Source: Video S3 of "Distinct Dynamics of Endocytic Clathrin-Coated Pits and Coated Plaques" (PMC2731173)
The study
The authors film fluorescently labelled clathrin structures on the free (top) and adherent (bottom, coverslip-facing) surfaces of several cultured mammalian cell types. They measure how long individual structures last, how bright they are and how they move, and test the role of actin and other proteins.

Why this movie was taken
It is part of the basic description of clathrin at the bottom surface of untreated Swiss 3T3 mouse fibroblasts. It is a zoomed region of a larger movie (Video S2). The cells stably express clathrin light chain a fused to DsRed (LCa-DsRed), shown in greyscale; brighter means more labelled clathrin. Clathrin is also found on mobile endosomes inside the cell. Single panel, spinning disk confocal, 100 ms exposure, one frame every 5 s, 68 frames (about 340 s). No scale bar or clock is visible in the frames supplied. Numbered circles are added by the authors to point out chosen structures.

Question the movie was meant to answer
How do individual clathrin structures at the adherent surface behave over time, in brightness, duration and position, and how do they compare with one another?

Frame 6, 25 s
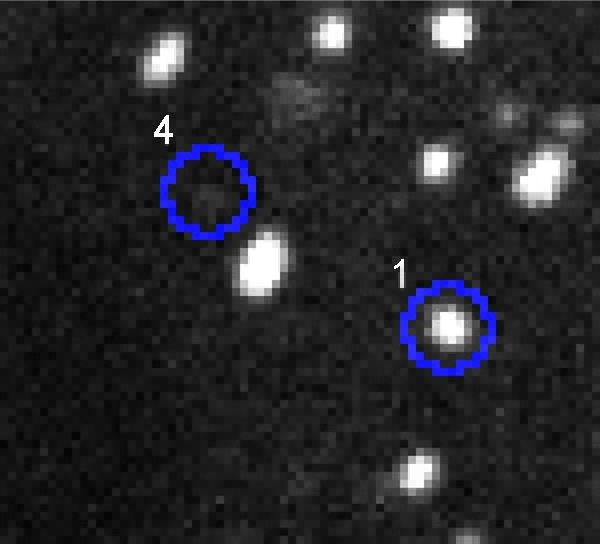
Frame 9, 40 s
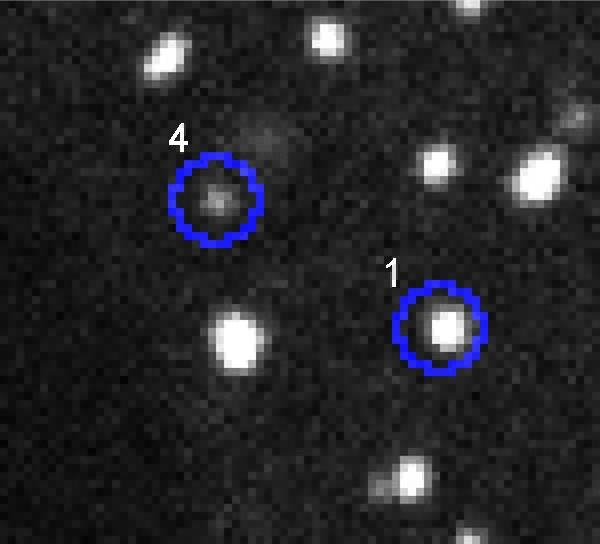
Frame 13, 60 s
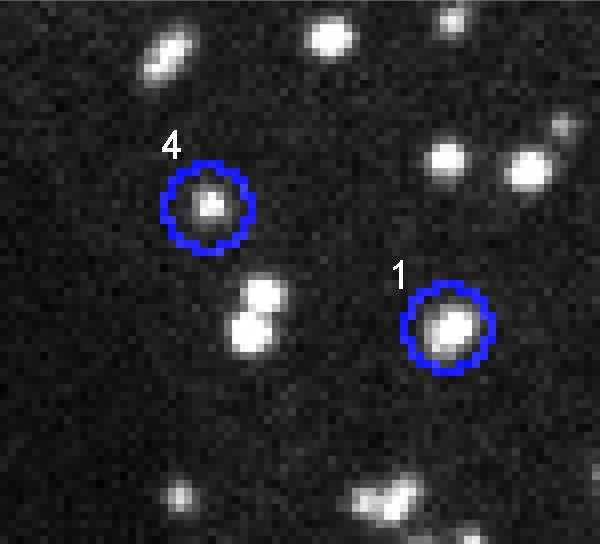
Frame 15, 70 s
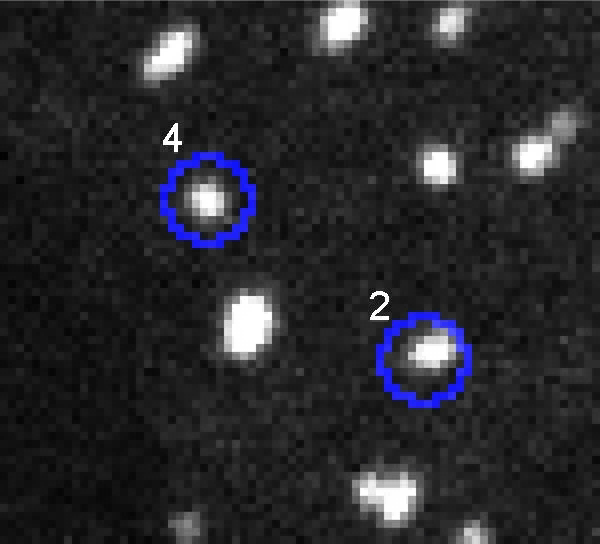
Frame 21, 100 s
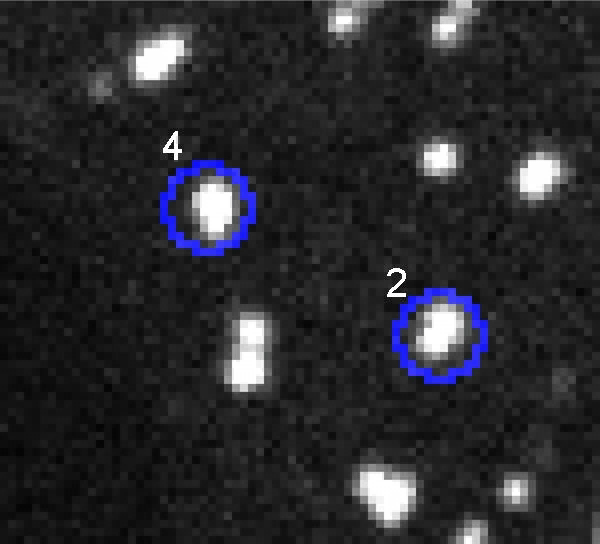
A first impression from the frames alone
Losses at crowded sites repeatedly coincide with a gain in the adjacent structure, unlike isolated coat 5. Seen: around 20-25 s the large upper-right structure loses a lobe as its right neighbour enlarges. At 65-70 s, 1 fades as 2 brightens. At 120 s, 2 dims as 3 gains. At 215 s the compact spot below 4 vanishes as 4 extends a lobe toward it. At 255 s, 3 disappears as its neighbour becomes larger. Coat 5, the isolated case, vanishes with no neighbour gaining. Coat 6 beside 4 is a counterexample without obvious gain, though 4 is saturated. Inference: clathrin-bearing membrane may merge laterally, or released triskelia may be captured locally. Some apparent lifetimes would then end by merging rather than internalisation.

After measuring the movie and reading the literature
Neighbouring clathrin pits mostly lose light, not merge
In four of five cases where a clathrin spot vanished beside another, its light was partly or largely lost and not passed on in full to the neighbour; in the fifth, two spots joined for about half a minute and then showed as two again.

The tests that would settle this, a scission marker or photoconverted clathrin, cannot be run on these films. What can be tested is whether a vanished spot's light turns up next door. Mostly it does not: it is conserved in one of five events, partly in one, and lost in three.

The movie is heavily clipped and ringed in blue, so I fitted spots with clipped pixels as lower limits and repeated the sums in ring-free Video S2. Coat 3 does rise as 2 fades (316 to 410), but is back to 311 one frame later while the pair falls from 693 to 314. At the upper right the neighbour was rising from the first frame and did not change when the main loss came, although an earlier step (-400 left, +250 right) fits the reader's account. Below plaque 4, about 89% of the lost light is gone within two frames. Between 1 and 2, about 60% is compensated, but 2 is already double. For coat 3 at 250-255 s, 362 and 317 become 857: light is conserved. The product is mostly fitted as two spots and is two again at 285 s, which favours overlap but does not exclude a brief union.

Across Video S2 I took each loss with its nearest unsaturated neighbour. Injecting a full transfer was detected in 183 of 195 losses, so the test works there; for saturated neighbours it does not. Gains above half the loss occurred in 20 of 33 pairs closer than 3.5 px, 9 of 68 at 3.5-5.4 px and 15 of 94 farther away. The close-range excess is real, but the reversed film gives 14 of 28. In U373 cells the closest pairs gave 5 of 22 forward and 15 of 38 reversed; BSC1 numbers are too small. One-way merging should favour forward time. Overlapping spots would not, but nor would merging and splitting at equal rates. Coat 5 is a poor isolated control, with a neighbour 10 px away.

The source paper already names 1, 2 and 3 as one hot spot and says each new spot appears before the previous one has gone. It reports an auxilin burst at each loss in a hotspot, notes that 6 is separate from 4, and excludes colliding objects. Fig 1 shows the hot spot; Fig 2 shows lifetimes only. The closest later paper clusters scission at hot spots.

So the hot-spot handover is seen and published. A general transfer is not supported. Budding, recapture and coalescence of these particular spots remain untested; only event E is left open.

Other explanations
1) Lateral coalescence. For: E conserves light; close-range excess in S2. Against: 3 of 5 events lose the light; E is two spots again at f58; reversed film gives a similar excess, and in U373 a larger one (15 of 38 against 5 of 22). About 10% for at least one event, most plausibly E.

2) Local recapture of released triskelia. For: short rise of 3 at f25, partial compensation in B, left/right step in A at f4-5. Against: the rise of 3 lasts one frame and there is no distance effect at 3.5-12.3 px in S2. A contribution below saturation or within 3.5 px cannot be excluded. About 10%.

3) Mobile endosome or unresolved spots crossing. For: f49-51 circled object 3 shifts about 6 px while a dim spot appears near its old place; legends say some structures are endosomal coats. About 50% for E alone.

4) Saturation/ring artefact as the whole story. Rejected: the losses are also seen in ring-free S2, though clipping limits gain estimates.

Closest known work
PMC2731173 (source, opened): nearest. Same hot-spot handover with overlap of successive pits, read as independent budding; collisions excluded from analysis. What is left as new: only the unreported, unproven light-conserving encounter E.
PMC3062526 (passages opened): NIH-3T3 clathrin with pH assay; scission clusters at hot spots, terminal or non-terminal. No merging between neighbours in the passages read.
PMC9532848 (passages opened): giant pits under raised tension split into fragments internalised separately. Splitting, not merging.
PMC5511353 (abstract only): plaques associate with coated pits.

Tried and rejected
Narrow-PSF free fitting over-split saturated spots. First population script returned nothing. Population sums counting every neighbour pair were replaced by one nearest neighbour per loss, with injected transfers and reversed film. The earlier use of all, mostly saturated, neighbours as evidence is withdrawn: injection shows low power. Pair-aperture sums are also limited by clipping and nearby spots. Unscaled template matching failed; rescaled, S2 aligned at correlation 0.92-0.93.

